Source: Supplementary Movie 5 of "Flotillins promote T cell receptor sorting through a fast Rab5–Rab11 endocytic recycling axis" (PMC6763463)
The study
The authors use photoactivatable fluorescent proteins and live imaging in Jurkat T cells, a human T cell line, to follow internalised T cell receptor, and test what the membrane-organising proteins flotillin-1 and -2 do in its traffic.

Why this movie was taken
To follow flotillin-2 itself after it is internalised. Three wild-type cells are shown side by side, on glass coated with activating anti-CD3 and anti-CD28 antibodies. Cyan is GFP-Rab4 (left), GFP-Rab5 (middle) or GFP-Rab11a (right); Rab5 marks early (sorting) endosomes, Rab4 and Rab11a mark recycling endosomes. Magenta is flotillin-2-PAmCherry, which fluoresces only after 405 nm light, aimed at a restricted area of the plasma membrane during five frames; untagged flotillin-1 is co-expressed. White boxes are enlarged below each cell. Confocal, one frame every 2.5 s; the number of frames is given differently in two places (60 or 150). No clock or scale bar is visible in the frames supplied.

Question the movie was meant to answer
Does photoactivated flotillin-2 meet or enter compartments labelled by each of the three Rabs, and if so, when and for how long?

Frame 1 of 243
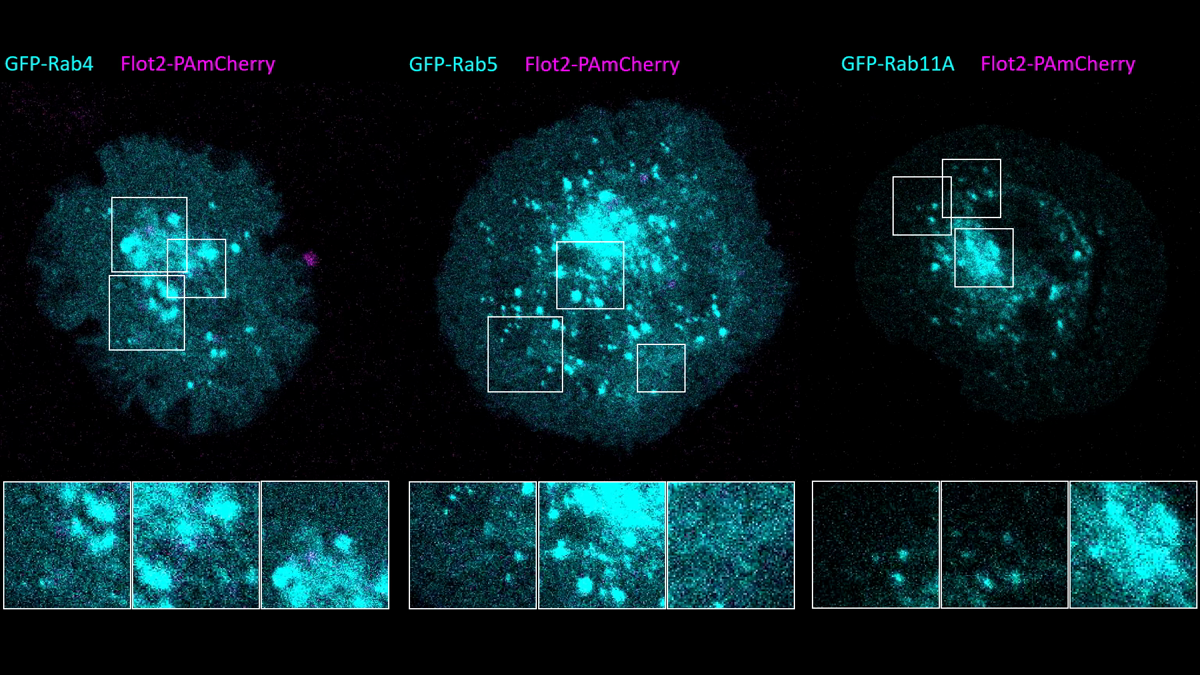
These Jurkat T cells are pressed against glass that engages CD3 and CD28, as if forming a synapse, and their broad, flattened footprints show they have already spread on it. Activated T cells keep internalising membrane and receptors, sort them in Rab5 early endosomes, and return part of the cargo through Rab4 (fast) or Rab11a (slower, often pericentriolar) recycling endosomes. Flotillin-1 and -2 are lipid-anchored proteins that assemble together on the inner face of membranes, which is probably why untagged flotillin-1 is supplied. Lighting up flotillin-2 only at a patch of plasma membrane lets its later inward route be followed against each Rab.

For now the Rab compartments are in place but the tracer is essentially absent. Rab5 marks many scattered vesicles around a dense central cluster; Rab4 marks fewer, larger clumped endosomes; Rab11a concentrates in one compact cluster, probably near the centrosome, with small outlying carriers. The haze filling each cell is probably GFP-Rab in the cytosol, along with out-of-focus membrane. Flotillin-2-PAmCherry gives only noise-level specks inside the cells, so most of it is still dark. One brighter spot at the Rab4 cell's margin could be early-activated protein or debris, so no meeting with any Rab can yet be judged.

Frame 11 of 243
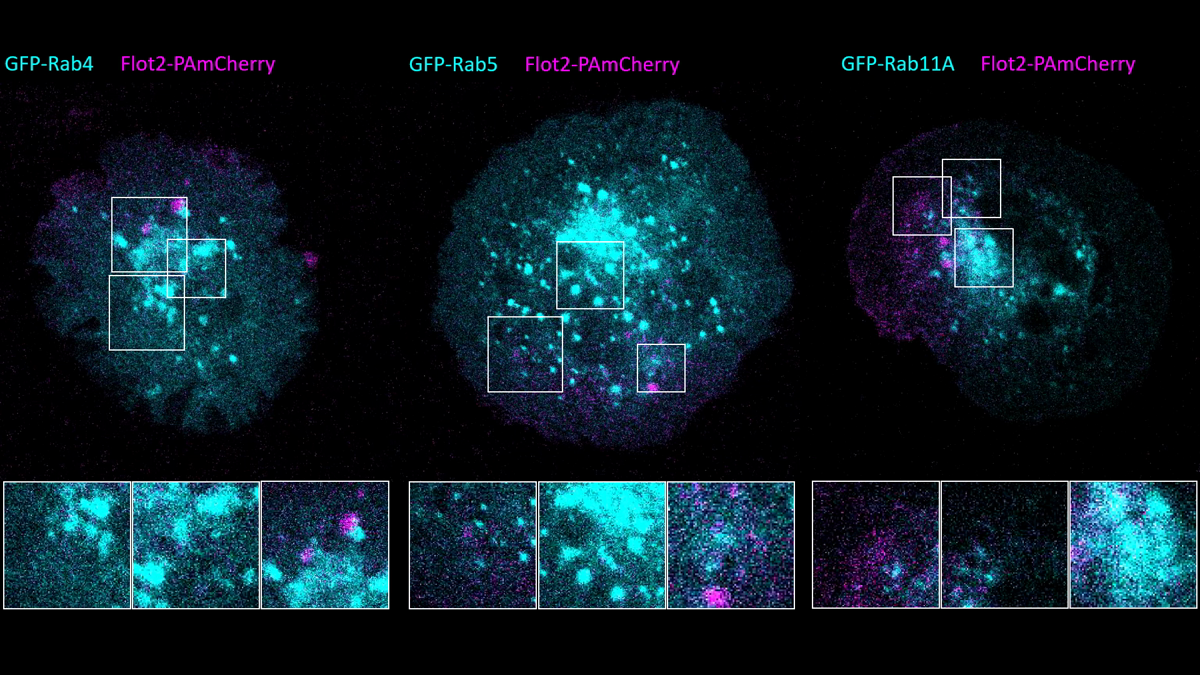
Flotillin-2 is being switched on in one sector of each cell, and bright spots are already appearing within or just inward of that sector. The signal there has at least doubled since frame 1 and the whole-cell signal is still climbing, so activation is probably not finished. The diffuse part is strongest along one edge of each cell, in the Rab11a cell along the margin nearest its endosome cluster, and fades inward. This is probably mainly plasma-membrane flotillin-2, with some diffusing out of the activated area. In the Rab4 and Rab5 cells the GFP-Rab haze dims in the same sector, most likely because the 405 nm light bleaches some GFP, so this need not mean Rab is leaving.

The first spots stand beside Rab endosomes more than inside them. One bright spot abuts a Rab4 endosome, one in the Rab5 cell lies near the activated edge without clear Rab5, and several touch the near side of the Rab11a cluster. Such early spots fit rapid uptake, as in Jurkat cells where most photoactivated TCRζ entered vesicles within 20 s [PMC5913236]. The light could also have activated flotillin-2 already on vesicles beneath the membrane. Entry into any Rab compartment is not yet shown.

The spot at the Rab4 cell's margin was there before activation and barely changed, so debris is now likelier.

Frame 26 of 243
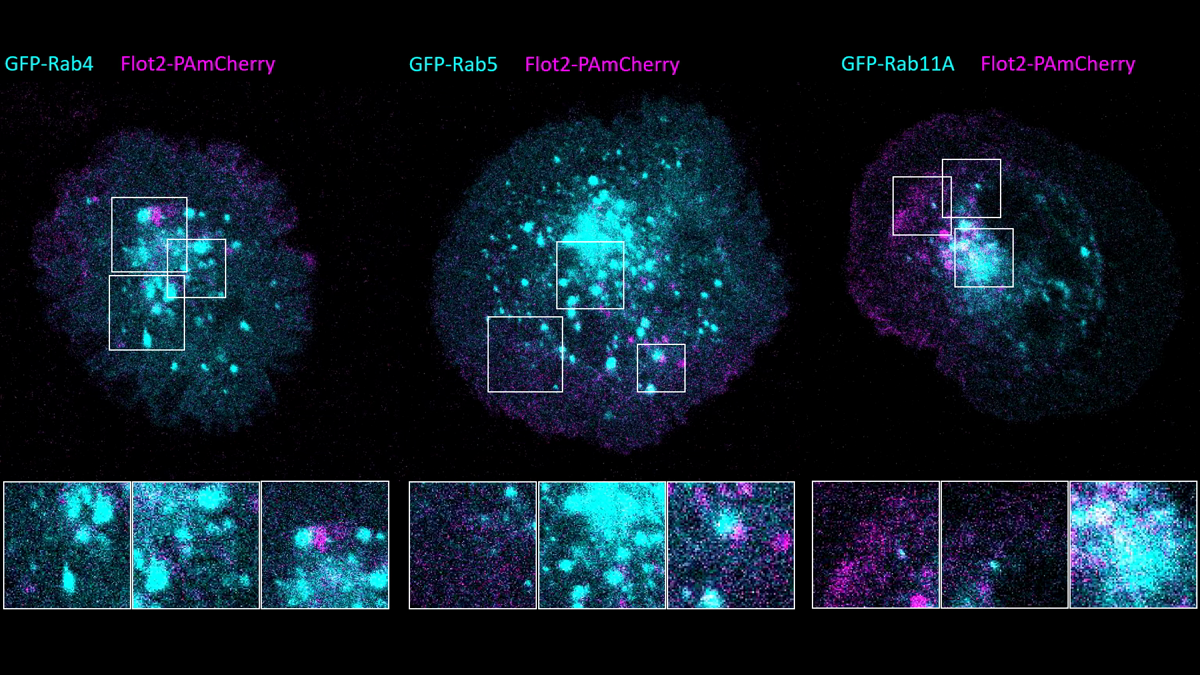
Flotillin-2 now shares space with a Rab5 early endosome, the clearest meeting so far, but the contact changes quickly. Near the activated edge of the Rab5 cell, a faint Rab5 structure brightens into a compact endosome with flotillin-2 overlapping its centre. It holds that overlap for several views; now flotillin-2 lies mostly on its flank, with separate flotillin-2 vesicles close by. This could be docking or brief fusion followed by sorting into a separate domain or carrier, although two vesicles merely crossing below the resolution limit would look similar.

In the Rab4 cell, flotillin-2 vesicles shift among Rab4 endosomes, and one is now pressed against a bright one without clearly merging. In the Rab11a cell, flotillin-2 overlaps the near side of the cluster, and its signal there rose in step with the activated sector before levelling off around frame 20. Rapid delivery is possible, but so is direct activation of flotillin-2 already resident there, so this overlap cannot be read as traffic; crowding also prevents assigning it to individual recycling endosomes. A transient flotillin-2 streak in the activated sector, since blurred, was probably a membrane fold.

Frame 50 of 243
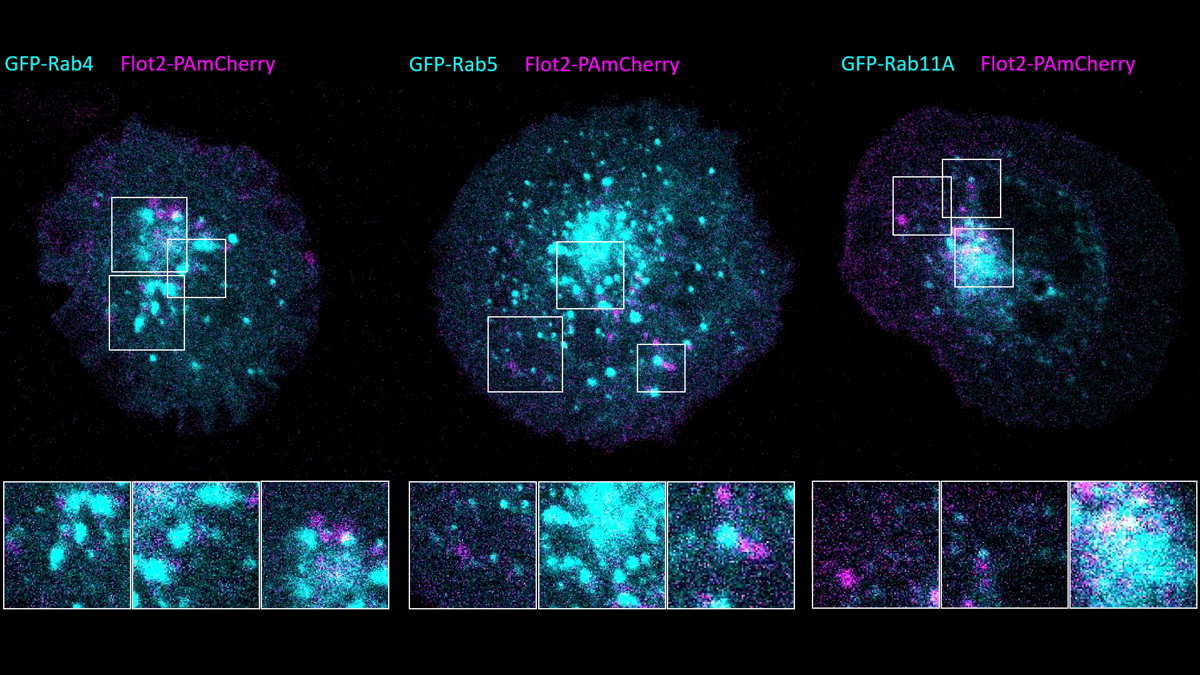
Flotillin-2 keeps a lasting but partial association with the Rab5 early endosome near the activated edge, then largely separates from it. Through most of this interval the two move together, with flotillin-2 always on the same flank, and only near the end does it come away. The elongated flotillin-2 structure now beside the endosome forms as this spot meets a second flotillin-2 vesicle that had approached on that side. The repeated contact makes a chance crossing less likely than I suggested earlier. It fits docking, or a shared endosome with flotillin-2 in one domain, but with a second vesicle involved, budding is not shown.

A similar lasting contact starts in the Rab4 cell: from about frame 35 a bright flotillin-2 vesicle sits against a small bright Rab4 endosome, and in the last two views it partly overlaps it. Other flotillin-2 vesicles in the Rab5 cell now lie closer to the central cluster, probably carried inward along microtubules.

In the Rab11a cell flotillin-2 still overlaps the cluster's near side, but one bright vesicle, first seen just outside that side at frame 41, travels back toward the activated margin. Traffic is therefore not only inward. This cell also keeps spreading, its footprint about a fifth larger than at the start. The activated sectors have lost little signal so far while the far side of the Rab11a cell slowly gains it, so lateral spread is more evident than bleaching.

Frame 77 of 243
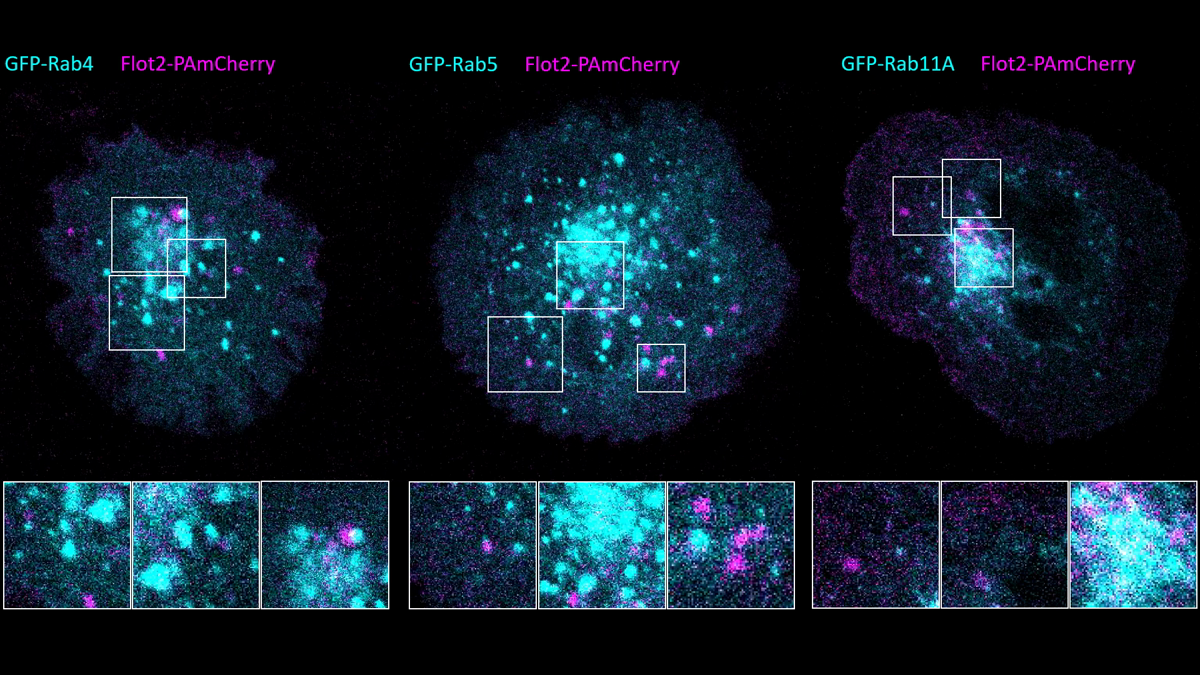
Flotillin-2 vesicles keep touching Rab5 endosomes and leaving them, while holding their own identity. Near the activated edge, the elongated flotillin-2 structure parts from its Rab5 endosome, briefly abuts a second, smaller one, then returns. For a time the first endosome has flotillin-2 on two opposite flanks, the second being a separate vesicle that came in from the other side. Now both have moved off, and the larger flotillin-2 structure looks branched, probably a tubule or clustered vesicles. This favours repeated docking or brief exchange over a stable shared compartment. Other flotillin-2 vesicles travel without obvious Rab5.

In the Rab4 cell, the vesicle that had come to rest against a bright Rab4 endosome stays there through the whole interval, its edge overlapping. The contact has now lasted about fifteen views, roughly 35 s at the stated 2.5 s spacing, the longest so far. Tethering or a shared endosome with separate domains could explain it. Other flotillin-2 vesicles have spread beyond the activated side.

In the Rab11a cell, flotillin-2 still overlaps the cluster's near side. The outlying vesicle finishes its outward run by about frame 62 and then lingers toward the activated margin without clear Rab11a.

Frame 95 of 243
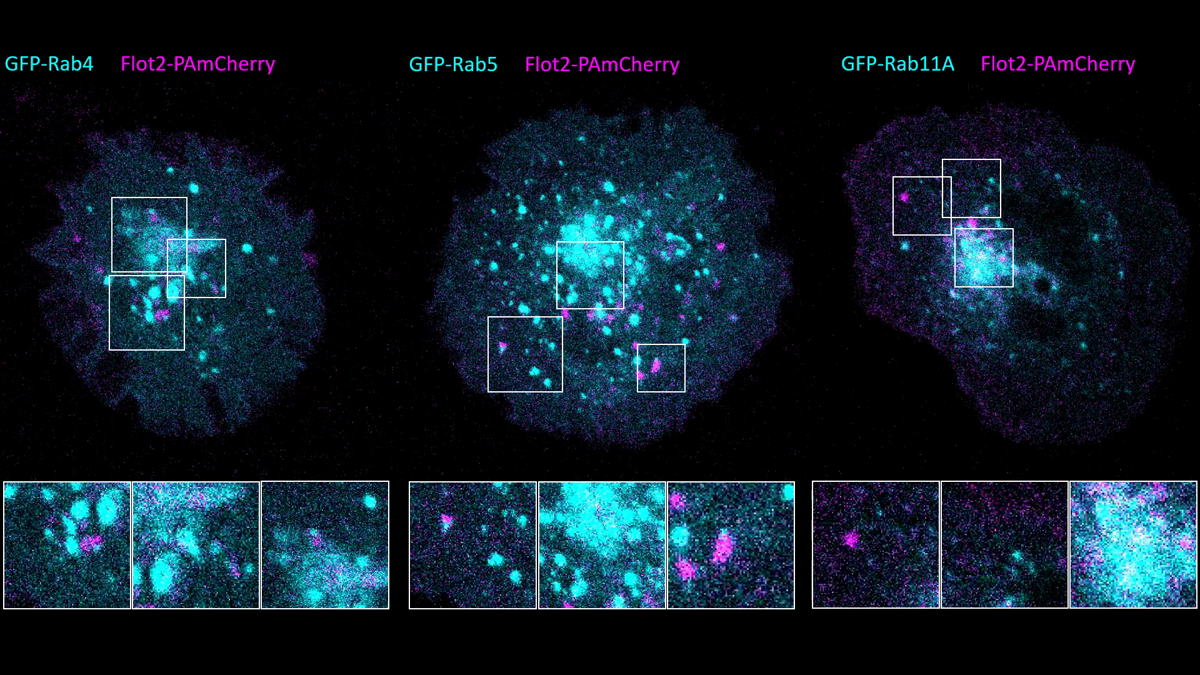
Flotillin-2 keeps making short contacts with Rab5 endosomes while a larger flotillin-2 structure goes its own way and comes apart. Near the activated edge, a small flotillin-2 vesicle rejoins the Rab5 endosome it had left, stays against its flank for several views, then separates again, supporting repeated docking over full merging. The branched structure nearby folds into a compact, then two-lobed body without clear Rab5, and finally appears as two separate pieces. The pieces together are about as bright as the body before, and no other vesicle was waiting beside it, so fission is the likelier reading, though a vesicle rising into focus could mimic it.

In the Rab4 cell, the long contact ends early, with flotillin-2 now apart from its endosome. Elsewhere flotillin-2 coincides almost centre to centre with a small Rab4 endosome for two views (86 and 89), the closest Rab4 overlap so far, then shifts to its edge and is gone from it by 95. It could be brief entry or a vesicle passing at another depth. Other flotillin-2 spots gather beside the neighbouring Rab4 endosomes.

In the Rab11a cell, overlap at the near side of the cluster weakens slightly while the whole-cell flotillin-2 signal holds steady, so bleaching is not the main cause. A distinct flotillin-2 spot stays at the cluster's margin, and the outlying vesicle still lacks clear Rab11a.

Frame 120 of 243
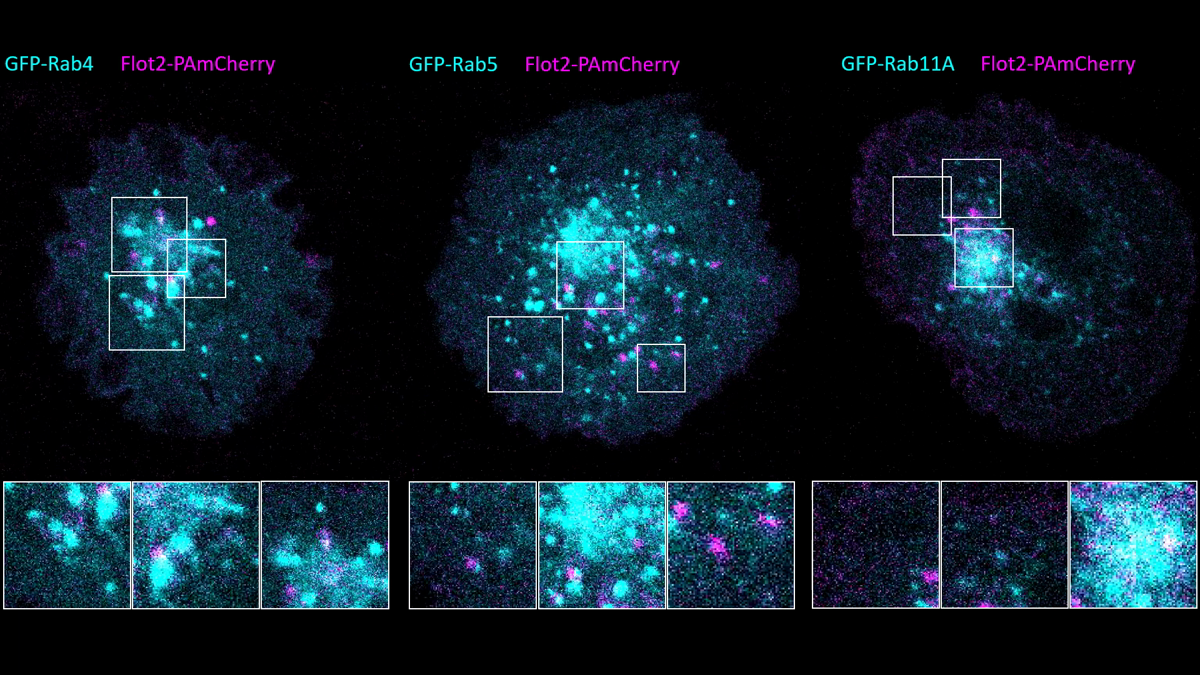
Flotillin-2 vesicles are now moving in toward the recycling compartments, most clearly in the Rab11a cell. The outlying vesicle that had stayed apart jumps a good part of the way inward between two views early in the interval, pauses, then shifts to the outskirts of the Rab11a cluster, still without clear Rab11a on it. This fits microtubule transport toward the cell centre. Flotillin-2 also overlaps parts of the cluster, but crowding still prevents proof of entry.

In the Rab4 cell, flotillin-2 settles around a large Rab4 endosome from about frame 98, first on its ends, then overlapping one end, a second sustained contact after the earlier one was lost. Another bright flotillin-2 vesicle travels against the flank of a different Rab4 endosome for four views (105 to 114), moving with it, then parts from it and now stands alone.

In the Rab5 cell, the flotillin-2 body near the activated edge compacts, then gives way to two spots that drift apart, both without clear Rab5. Their summed brightness roughly matches the earlier body, so fission is likely, though a neighbour moving in is not excluded. Meanwhile, flotillin-2 overlaps a Rab5 endosome beside the central cluster from mid-interval on, so Rab5 contact is not confined to the periphery.

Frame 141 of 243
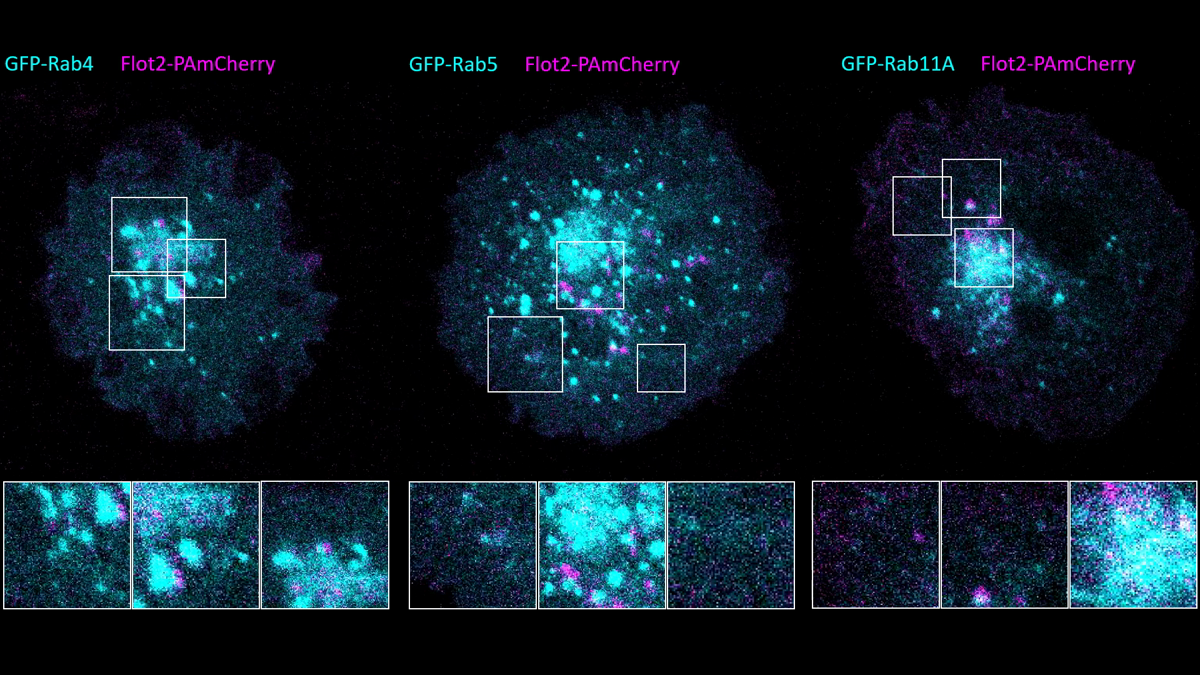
Flotillin-2 now coincides with small, outlying endosomes more clearly than before, though still briefly. In the Rab5 cell, a peripheral flotillin-2 vesicle first sits beside a faint Rab5 endosome, then overlaps it as one compact spot for two successive views before both signals dim together. Fading together suggests one joined structure leaving focus or dispersing, but tight docking would look the same. Of the spots near the activated edge, some vanish, while a neighbouring pair drifts a short way inward, and one of the pair ends on a Rab5 endosome with strong overlap. Beside the central cluster, the earlier overlap slips back to flank contact.

In the Rab11a cell, the vesicle that came in from the activated side meets a small Rab11a carrier outside the crowded cluster. It abuts the carrier at 135, stands apart in the next view, and coincides with it almost completely in the last one, the first such overlap away from the cluster. One view cannot separate entry from docking.

In the Rab4 cell, flotillin-2 stays against the large endosome but changes flank, favouring tethering or a mobile subdomain over full mixing. Another flotillin-2 spot has come to sit beside a small Rab4 protrusion.

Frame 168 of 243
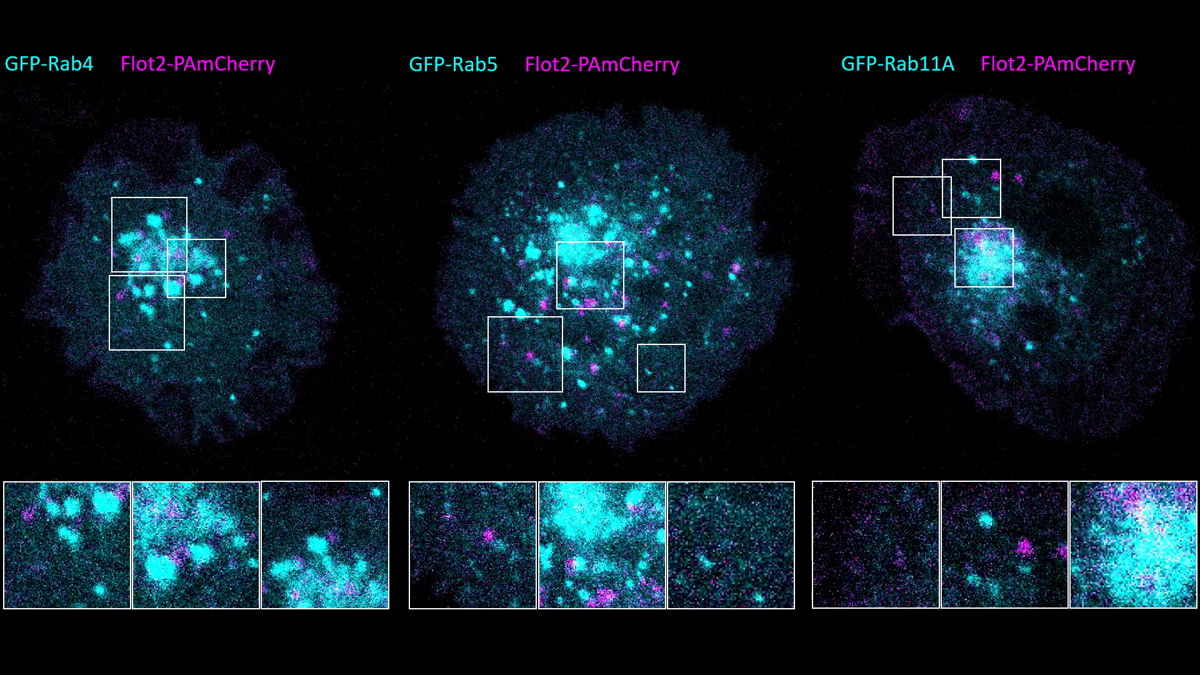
Flotillin-2 makes its longest near-complete overlap with Rab5 yet, while the promising Rab11a overlap does not last. In the Rab5 cell, from frame 153 one bright flotillin-2 vesicle outside the cluster also carries a Rab5 signal at nearly the same position, and it still does in the last view. The Rab5 on it varies and is clearer than on most flotillin-2 vesicles, even though a brighter, separate Rab5 endosome passes close by. This fits a vesicle with both proteins in one membrane, or a tightly docked pair. Elsewhere a peripheral flotillin-2 spot aligns beside two small Rab5 endosomes, then stands alone, and several others line up beside endosomes near the central cluster with partial overlap.

In the Rab11a cell, flotillin-2 slides to the side of its carrier for two views and is gone by 150, while the carrier remains. Flotillin-2 either left it or moved out of focus, which weakens stable entry. A different flotillin-2 vesicle leaves the cluster's margin and moves outward, clear of small Rab11a carriers. Overlap on the cluster's near side persists, more diffusely.

In the Rab4 cell, contact with the large endosome loosens after about 153, and flotillin-2 comes to lie in the gap between it and its neighbour. A separate flotillin-2 spot keeps touching the small Rab4 protrusion until about 162, then parts from it.

